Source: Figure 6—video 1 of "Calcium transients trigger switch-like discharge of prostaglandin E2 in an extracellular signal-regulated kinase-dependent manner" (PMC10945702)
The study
The authors use fluorescent biosensors to film signalling between neighbouring cells in confluent sheets of Madin–Darby canine kidney (MDCK) epithelial cells and in mouse skin. They follow calcium, ERK and PKA activity and study the lipid messenger prostaglandin E2.

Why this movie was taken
It is part of the work comparing ERK and PKA activity in the same living MDCK cells, which carry two FRET biosensors. No drug treatment is stated for this movie. Left panel: ERK activity from the nuclear sensor EKAREV-NLS (YPet/ECFP ratio), blue low to red high, scale 0.7 to 1.6. Right panel: PKA activity from Booster-PKA (mKate2/mKOκ ratio), black/dark red low to pale yellow/white high, scale 0.6 to 1.2. Both panels show the same field. The X is at the same position in both; the caption does not say what it marks. The figure legend gives ERK images every 5 min and PKA images every 1 min. The printed clock runs from -60 to 60 min. Scale bar 200 µm.

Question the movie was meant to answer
How do ERK activity and PKA activity change over time in the field and around the X, and is there any relation between the two in place or timing?

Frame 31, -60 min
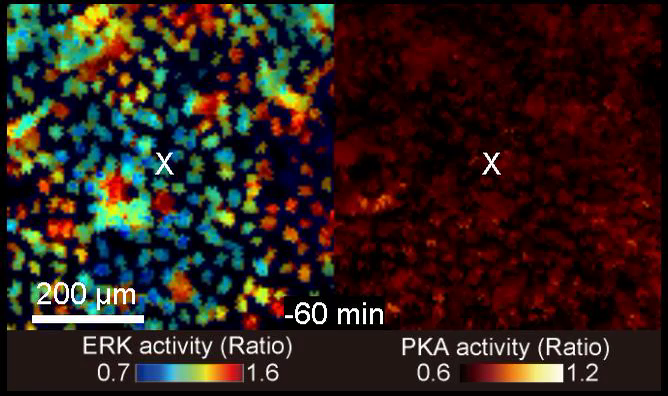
This is a confluent MDCK sheet, an epithelium in which each cell signals to its neighbours through two kinase pathways. ERK acts downstream of growth factor receptors, Ras and Raf. In MDCK sheets, other work shows that ERK activity can pass from cell to cell in waves that depend on EGFR ligands and their shedding (PMC8548211). PKA responds to cAMP, which rises when ligands such as prostaglandin E2 engage Gs-coupled receptors (EP2 and EP4). Because both sensors report from the same cells, the movie can test whether a cell's ERK state bears on where or when PKA switches on.

At this point ERK activity is mosaic from nucleus to nucleus but also zoned across the sheet. EKAREV-NLS shows most strongly active nuclei in two zones, one near the left edge and one filling the right side from about 160 µm beyond the X, with mainly low to intermediate nuclei between. The X lies in this quieter middle, with only a few highly active cells or clusters nearby. One frame cannot show whether the zones are travelling waves. PKA is near the bottom of its range almost everywhere, including at the X, which suggests low basal cAMP. The modestly higher patch far left of the X and the scattered specks could be weak local activity or ratio noise.

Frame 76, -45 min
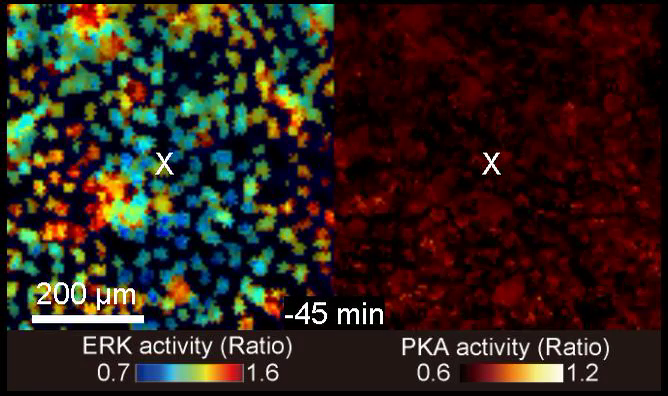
ERK activity is travelling rightward through this sheet in two places. On the left, at -60 min, scattered nuclei were strongly active; over the next 15 minutes more of their neighbours switch on, and the active zone reaches the left edge of the large cluster beside the X. On the far right, the large active zone retreats from its inner side, its rear edge moving from about 160 to about 210 µm beyond the X. That looks like the back of an earlier wave leaving at a few µm per minute. Stepwise recruitment at one zone's front and orderly quieting at the other's rear favour travelling waves over independent flickering, and would fit the EGFR-ligand relay known from other MDCK work. Ligand shedding itself is not visible here.

Between the zones ERK falls: the active cluster up and right of the X drops to low or intermediate, and the strongly active cell just below the X begins to decline, probably through negative feedback or phosphatases. Most nuclei around the X remain low.

PKA stays near its floor, and the slightly higher patch far left of the X fades. So rising ERK has not, so far, been accompanied by a clear PKA response.

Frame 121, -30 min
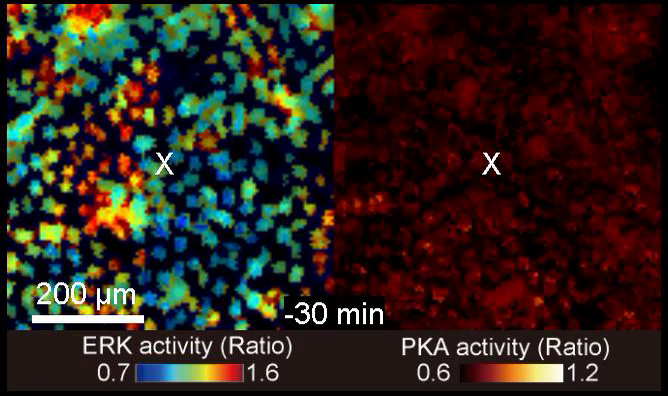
The ERK activation now behaves as a travelling wave approaching the X. Strongly active nuclei that lay farther left at -45 min have partly relaxed to intermediate activity, while cells nearer the X, low before, have switched on. The leading edge has advanced roughly 50 µm in 15 minutes, a few µm per minute, which suits stepwise relay from cell to cell. A smaller active group up and left of the X also recruits neighbours from about -40 min. By -30 min the two zones nearly join into a band running down to the large cluster. The earlier active zone on the far right has almost left the field.

The decline behind the front probably reflects negative feedback on Ras–Raf signalling and phosphatases, which would also help keep the wave moving one way. Cells immediately beside the X and to its right remain low, so the front has not reached it. The active cell just below the X has gone quiet.

PKA stays close to its floor even where ERK is high. A faint rise does begin among cells just left of and above the X from about -34 min, only about 0.02 in ratio, with one cell-sized signal touching the X's left side. That could be slightly higher cAMP, or a change in cell shape that shifts the ratio. ERK activation over this interval is therefore not enough to raise PKA strongly.

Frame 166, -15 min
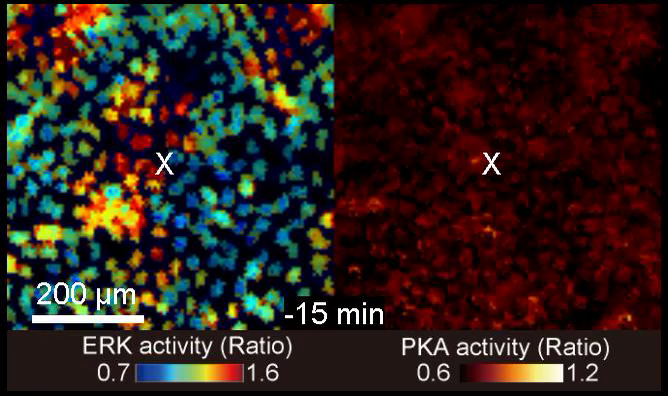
The ERK wave reaches the X during this interval, relayed cell by cell from the left. The right part of the large cluster, still low to intermediate at -30 min, switches on by about -25 min. A low cell just up and left of the X becomes strongly active by about -20 min, and by -15 min nuclei touching the X's left and lower-left sides are active too. The edge has moved roughly another 50 µm, matching the earlier pace of a few µm per minute. Most cells to the right remain low, so the X now sits at the leading edge.

Behind the front, cells farther left fall to low or intermediate activity and the upper-left group starts to relax, again consistent with negative feedback. One nucleus inside the cluster stays low throughout, so not every cell responds to its neighbours.

PKA rises faintly in the same cells. The patch just left of and above the X, about 80 µm across, climbs by a few hundredths in ratio as ERK rises there, while cells on the right stay flat. A cell-sized signal touching the X's left side persists in place through the interval, so it is not mere flicker, though a few similar spots appear elsewhere. This could be slight cAMP production in ERK-active cells, or a shape change as the wave passes. It is far from a full PKA response.

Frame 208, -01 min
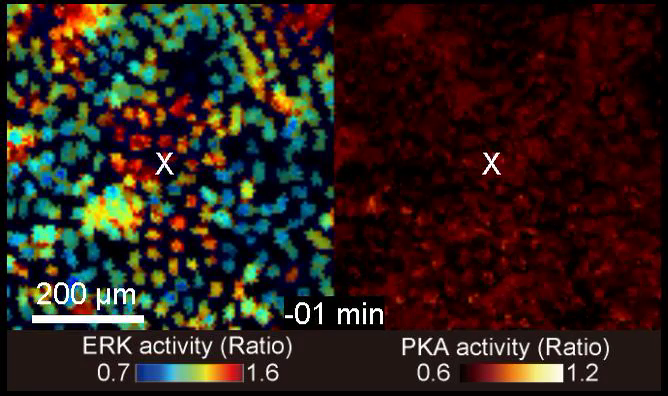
The ERK wave passes through the X, so by -1 min the cells around it sit inside the active band rather than at its edge. Cells up and right of the X, low at -15 min, switch on by about -6 min, and more follow to its right. Below the X, a previously mixed group becomes mostly active. The front has gained about another 50 µm, keeping its earlier pace, while many cells farther right remain low.

Cells just left of the X stay strongly active 15 to 20 minutes after switching on, so each pulse outlasts the relay between neighbours, making the band several cells wide. Behind it, the large cluster falls to intermediate activity and the upper part of the upper-left group relaxes, consistent with negative feedback. A few cells at the far left edge reactivate, perhaps starting another wave.

PKA stays low, but the faint elevation in the ERK-active cells left of and above the X holds at about 0.04 above its earlier level. The cell-sized signal beside the X lasts until about -6 min and then fades. Even well-established ERK activity has therefore been accompanied by no more than a weak PKA change, which could be real sub-maximal activity or a shape effect on the ratio.

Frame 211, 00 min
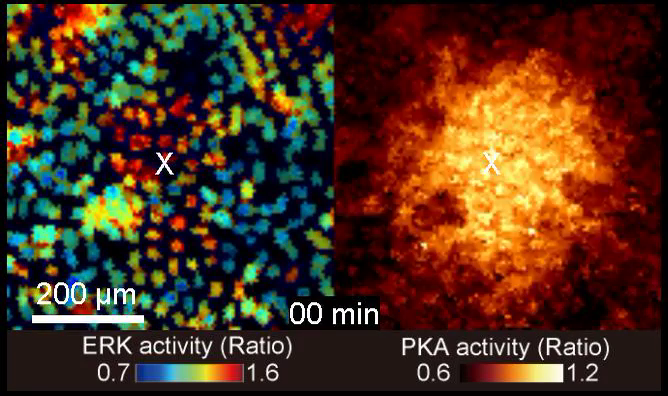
PKA switches on abruptly in a broad disc of cells around the X, which probably marks the source, with time zero aligned to this burst. Within one minute Booster-PKA rises from near its floor across a patch roughly 400 µm wide, strongest near the X and fading outward. ERK relay at a few µm per minute could not cover that distance so fast. A small, diffusible messenger could: probably prostaglandin E2 released by one or a few cells, raising cAMP through EP2/EP4 in their neighbours. The release itself is not visible, and cAMP passing through gap junctions is an alternative.

The ERK image is unchanged, as expected from its 5-min sampling. PKA-active cells include many with low ERK to the right of the X, so responding does not require high ERK. The burst centres in the ERK-active band, however, so ERK may prime the releasing cell. The large cluster lower-left of the X stays mostly PKA-low, perhaps through poor ligand access, fewer receptors or weak sensor signal.

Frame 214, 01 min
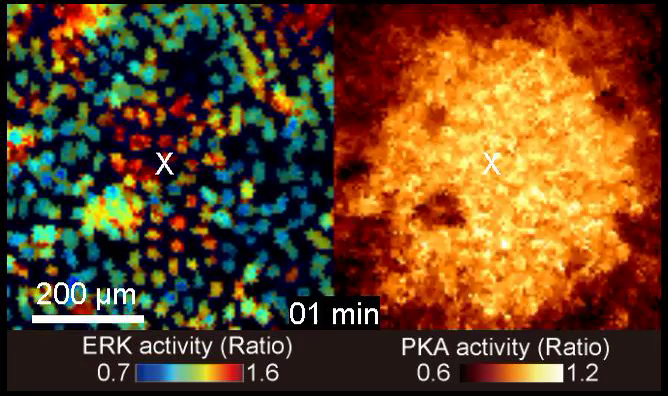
The PKA response is still spreading outward, but more slowly, as expected for a messenger diffusing from a brief, local release. The active patch widens from about 370-400 to about 510-550 µm, so its edge advances roughly 70 µm in this minute, against about 200 µm in the first. Cells that were weakly active at the rim, and the lagging group to the right of the X, now approach the level of those near the centre, while the centre itself has stopped rising. That plateau suggests either that its cAMP supply has already peaked or that PKA or its sensor is nearing saturation there. So wide and even a rise fits extracellular prostaglandin E2 better than cAMP leaking through gap junctions, which should weaken steeply with distance. In MDCK sheets other work indicates that prostaglandin E2 acts mainly in the basolateral space, which keeps such patches round (PMC11496778).

Both ERK-active and ERK-low cells within about 170 µm of the X now reach the same PKA level, so a cell's ERK state does not set how well it responds. The large cluster lower-left of the X rises to less than half its neighbours' level, so its cells probably differ in receptors, ligand access or sensor signal. The ERK image has not been updated, so any effect of PKA on ERK cannot yet be judged.

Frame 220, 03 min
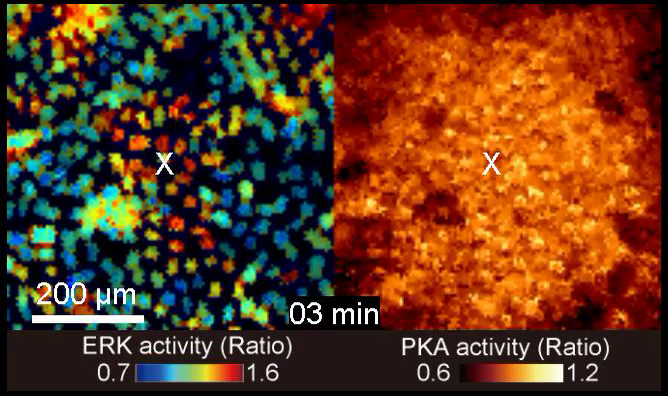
The PKA response has peaked and is now being switched off, after the messenger spread thinly a little farther. By 2 min Booster-PKA dips slightly around the X while cells at and beyond the rim, including the upper left, still rise to a modest level. By 3 min it falls clearly almost everywhere, rim and centre alike, with only the faint outermost upper-left cells holding. The boundary blurs as a result. A centre that falls a minute before its rim fits a brief release diluting by diffusion. Phosphodiesterases probably clear cAMP as phosphatases reverse the sensor's phosphorylation. This prompt fall favours a peaking cAMP supply over sensor saturation as the reason for the plateau at 1 min.

The ERK image has now updated. Many nuclei around the X remain active, though several left of and above it fall slightly. PKA can restrain Raf in some cells, but ERK also drops at the left edge, outside the strong PKA patch, so normal decay behind the wave explains this equally well.

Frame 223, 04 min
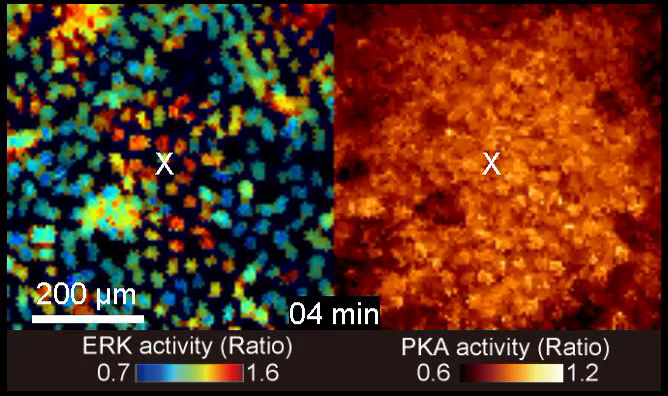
PKA is now switching off across the whole responding area, and its outward spread has ended. Booster-PKA falls another step within this minute, both near the X and among the upper and left rim cells, including those that had risen as late as 2 min. Messenger reaching the periphery has therefore probably become too dilute to sustain cAMP production, while phosphodiesterases and phosphatases reverse the response everywhere.

The fall is uneven: cells around and below-right of the X keep more activity than those above and to the left. Cells nearer the source probably received more ligand and take longer to recover, though differences in receptor or phosphodiesterase levels could also contribute. No new centre of activation appears, which favours one brief release over relay by the responding cells. The large cluster stays low.

The ERK image has not been updated, so it cannot show whether ERK changed alongside this decline.

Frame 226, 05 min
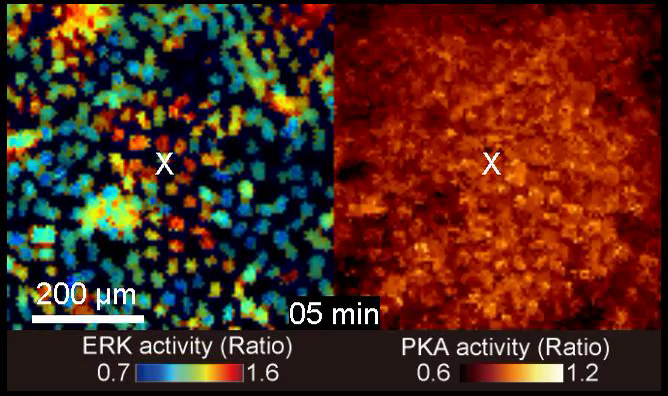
The PKA pulse keeps decaying, and cells now differ clearly in how fast they recover. Booster-PKA falls by a somewhat larger step than in the previous minute, to a little under half its peak rise. Cells above and left of the X approach the lower part of the range, while scattered single cells just right of and below-right of the X stay higher than their neighbours. Phosphodiesterases and phosphatases are probably now outpacing a waning cAMP supply, at rates that vary from cell to cell.

The slowest-recovering cells are not simply those closest to the X, since cells just above and left of it have dropped as far as more distant ones. That weakens my suggestion that ligand dose near the source sets recovery time. Differences in receptors or phosphodiesterases are alternatives. Ligand drifting in the medium is less likely, because in MDCK sheets other work indicates that prostaglandin E2 acts mainly in the basolateral space (PMC11496778).

No second burst appears. The ERK image has not been updated, but in its last state high-ERK and low-ERK cells keep the same PKA level, so ERK does not set PKA recovery in any obvious way.

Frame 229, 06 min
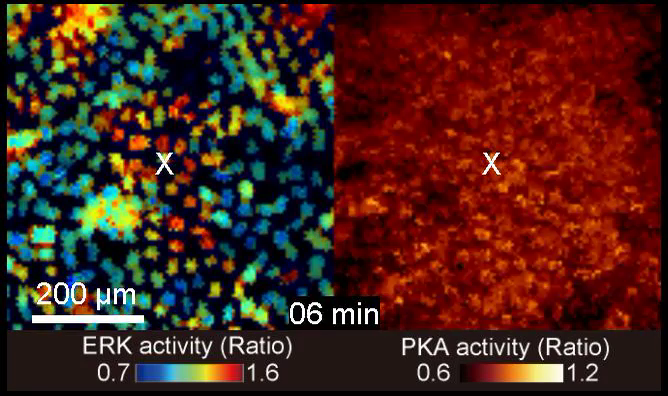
The sheet is clearing its PKA response almost everywhere, with another clear drop in this minute. Booster-PKA now sits in the lower part of its range over most of the patch, including around the X, though still above the pre-burst floor. About five minutes after the peak, phosphodiesterases and phosphatases therefore seem to be reversing the signal with little new cAMP production, as expected if the ligand came in one brief release and has since diluted.

Several slow cells keep their identity: those just below-right of the X and a pair farther down and left stand above their neighbours in both frames, while falling themselves. That persistence argues against pure ratio noise and favours lasting differences between cells, perhaps in receptors or phosphodiesterases, although differing sensor baselines could contribute. Cells above the X remain lower overall than those below-right.

No new burst appears. The ERK image has not been updated, so it adds nothing here.

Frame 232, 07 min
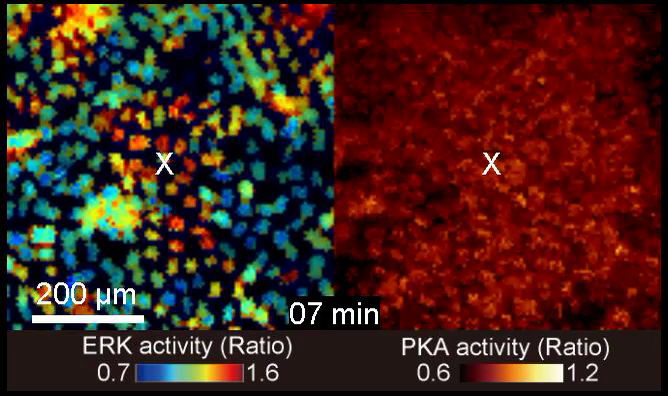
The responding cells have now lost most of the PKA pulse. Booster-PKA falls another step on all sides of the X, leaving about a quarter of the peak rise. A rise completed in one to two minutes is thus taking at least twice as long to reverse. That asymmetry suits a sudden release of ligand followed by slower clearance, as the ligand dilutes, phosphodiesterases degrade cAMP and phosphatases reset the sensor.

The slow cells fall too but do not catch up. Those just right of the X and a little farther below-right still stand above their neighbours by about as much as a minute ago. That keeps alive the idea of a real difference in recovery between cells, perhaps in receptors or phosphodiesterases, while some of the smallest specks are no more than flicker.

No second burst appears, and the ERK image has not been updated.

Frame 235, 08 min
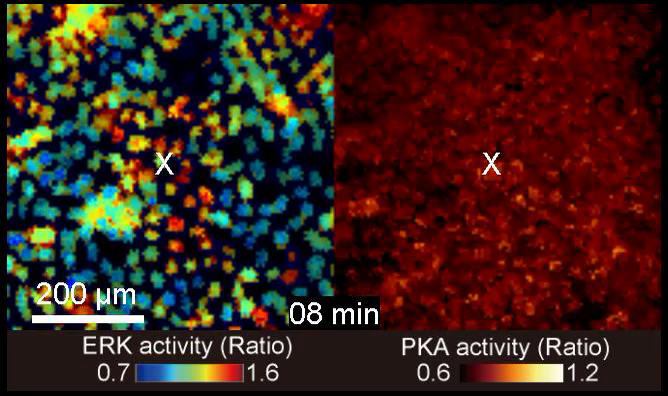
The sheet's PKA pulse is nearly over, while its ERK pattern keeps changing largely independently. The ERK image now updates, giving a second view since the burst, five minutes after the first. Some nuclei left and up-left of the X fall from strong to intermediate activity, while several below and right of it stay active or rise, including a pair below-right. This suits an ERK wave relaxing at its rear while its front persists. The front itself has advanced only about 10 µm since just before the burst, less than its average pace predicts. PKA could be slowing the relay, but part of the front also paused for about 10 minutes before the burst, so this is weak evidence. There is no synchronous ERK rise or collapse matching the wide PKA patch. A few cells near the left edge also regain activity, perhaps an early following wave.

Booster-PKA loses about another third of what remained, nearing its floor above and left of the X, as expected when cAMP runs down at a roughly constant fractional rate. Slow cells right and below-right of the X keep more signal than their neighbours, supporting slower recovery there, or a higher sensor baseline.

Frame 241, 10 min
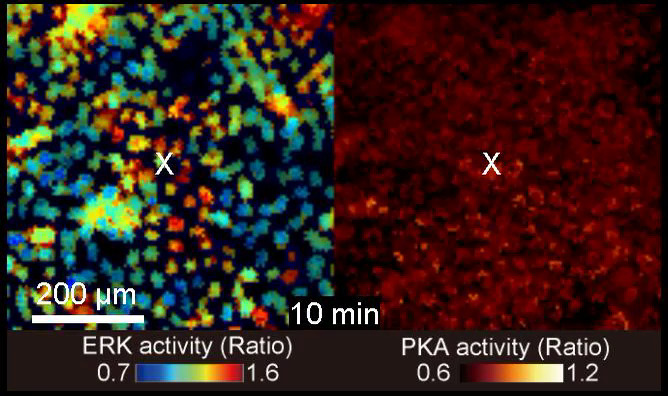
The sheet has nearly finished resetting PKA, about ten minutes after the burst. Booster-PKA falls a little further at 9 and again at 10 min, bringing most cells around and above the X close to the pre-burst floor. The steps are now smaller than those between 3 and 6 min, as expected when phosphodiesterases have removed most of the extra cAMP and phosphatases are clearing the last phosphorylated sensor. With no renewed rise anywhere, the response still looks like one brief release that the responding cells did not relay.

A small group just right of and below-right of the X stays slightly above its neighbours in all three minutes, though its excess is shrinking. Slower cAMP clearance or a higher sensor baseline could explain this. Many specks farther down change from minute to minute and are probably ratio noise.

The ERK image has not been updated, so it gives no new test of a delayed PKA effect.

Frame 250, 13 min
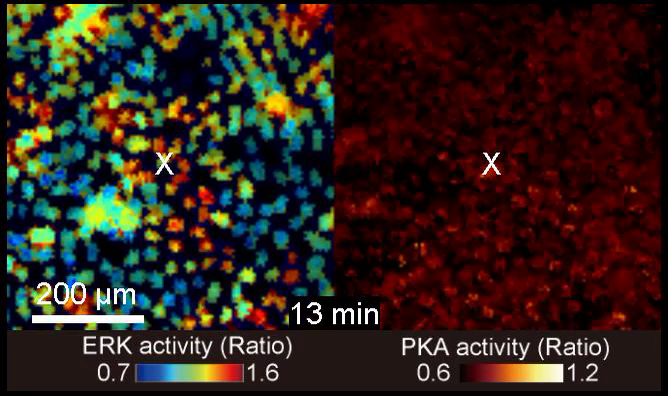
The sheet has essentially reset PKA, while ERK signalling carries on by its own rules. Booster-PKA drifts down in small steps to 13 min, and darker cells now reappear around and above the X, as expected once phosphodiesterases have returned cAMP close to basal and phosphatases have dephosphorylated the sensor. The group right and below-right of the X loses most of its excess but stays about 0.02 above its neighbours, only slightly more than before the burst, so most of the difference was slow recovery and the rest may be baseline.

The ERK image updates at 13 min. More cells near the left edge, up and left of the X, become strongly active, strengthening the case for another ERK wave entering behind the one at the X. Many nuclei around and below the X stay active, though some ease slightly, and most farther right remain low. Thirteen minutes after the PKA burst, its footprint still has no matching ERK rise or collapse, but a weak or local effect cannot be excluded.

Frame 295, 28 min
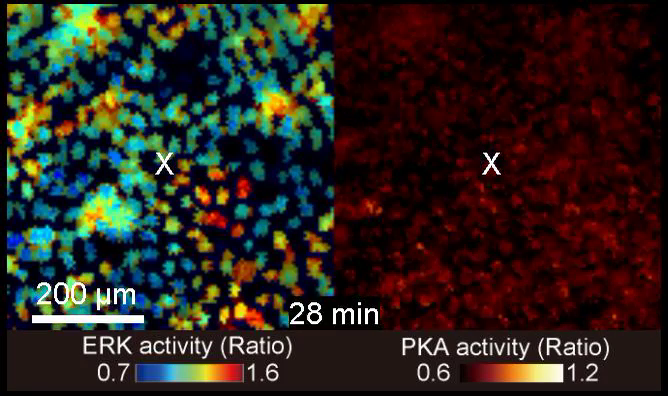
The ERK wave leaves the X, and the PKA burst leaves no obvious imprint on it. Nuclei beside the X, switched on around -20 to -15 min, stay active until about 20 min, then fall to low or intermediate by 28 min, as do many above and right of it. This pulse of roughly 35 to 45 minutes probably ends through negative feedback on Ras–Raf and phosphatases. Cells below-right of the X stay strongly active, and a few there switch on further, so the band moves on mainly in that direction. Those cells also lay within the PKA patch, which argues against uniform PKA suppression of ERK, though a delayed effect in some cells remains possible.

Near the left edge, ERK activity strengthens and recruits a few cells inward by 18 min. The left part of the large cluster rises again by 28 min, supporting a following wave.

PKA stays close to its floor with no second burst. The faint PKA elevation left of and above the X has sunk as ERK falls there, while cells below-right of the X, where ERK is now high, sit about 0.03 above their level before the burst. The two faint patterns therefore move together, although a shape change carried by the wave could also produce this. High ERK may permit the release, but is not sufficient for it.

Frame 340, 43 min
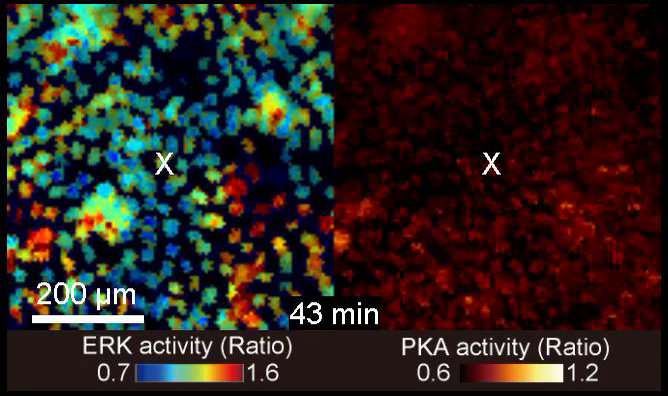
The ERK wave that crossed the X keeps moving right, leaving the cells around the X largely quiet. Below-right of the X, strongly active nuclei relax toward intermediate activity, while previously low cells farther right switch on from about 33 min. The active zone shifts roughly 50-70 µm in 15 minutes, near its earlier pace and consistent with continued neighbour relay followed by negative feedback.

Support for a following wave is mixed. The upper-left cells that seemed to carry it inward have relaxed, so I overread it as one advancing front. Instead, cells below-left of the large cluster jump from low to strongly active by 33 min, and the cluster's lower-left part follows by 38 min.

Near those cells, at the left edge, a roughly cell-sized PKA signal begins to rise at about 28-30 min, as ERK rises around it, and plateaus by about 34 min at nearly two-thirds of the burst's height near the X. It persists to 43 min without spreading. It is not a second burst; it may be cell-autonomous PKA activity, or a change in cell shape altering the ratio. The faint elevation below-right of the X, among ERK-active cells, strengthens slightly. Elsewhere PKA stays near its floor.

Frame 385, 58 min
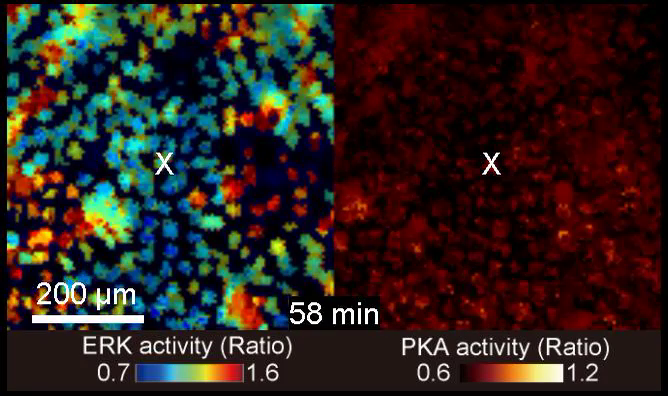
The sheet continues to relay ERK activity on both sides of the X, without another PKA burst. Far to the right, cells that were low or intermediate at 43 min become strongly active, while a column of cells farther down relaxes, as expected if the wave that crossed the X travels on and negative feedback quiets cells behind it. Nuclei around and below the X stay low. A separate group beside the upper-right cluster switches on from about 48 min, so not all activation belongs to one front.

Cells at the left edge and toward the large cluster also become active, which strengthens the case for a following wave, though it remains well short of the X.

The single-cell-sized PKA signal at the left edge fades between about 50 and 58 min without recruiting neighbours, so it was probably a slow, cell-autonomous change or a ratio effect. Averaged over tens of cells, PKA is again faintly raised where ERK is high, both below-right of the X and in the left-edge zone that has just switched on, but only by a few hundredths. ERK therefore recurs while the PKA burst remains a single event: high ERK may favour messenger release, but the release probably needs another trigger, which one burst cannot identify.

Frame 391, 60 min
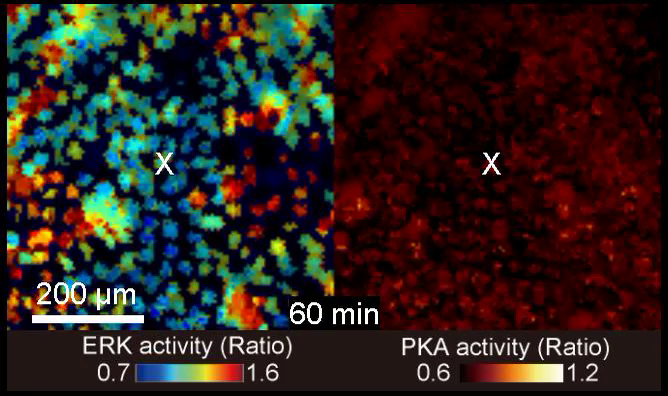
The sheet stays at rest in PKA for these last two minutes: Booster-PKA remains near its floor, including around the X, and the specks farther down and to the right change between minutes without recruiting neighbours, so they are flicker rather than new messenger release. The ERK image has not been updated, so it shows nothing new about the waves.

Across the two hours, the one PKA burst began while cells at the X were inside the ERK wave's active band, 15 to 20 minutes after those beside it switched on. That fits ERK priming a cell to release prostaglandin E2, with a second trigger setting the moment; in other MDCK work such bursts follow calcium transients in cells with high ERK (PMC11496778). Neither calcium nor prostaglandin is visible here. Apart from the burst, PKA rose by a few hundredths at most over ERK-active patches, either weak activity or a shape effect. Responding cells needed no high ERK, and other ERK-active regions produced no burst. One event cannot exclude coincidence, so the link needs many bursts and ERK inhibition to test it.

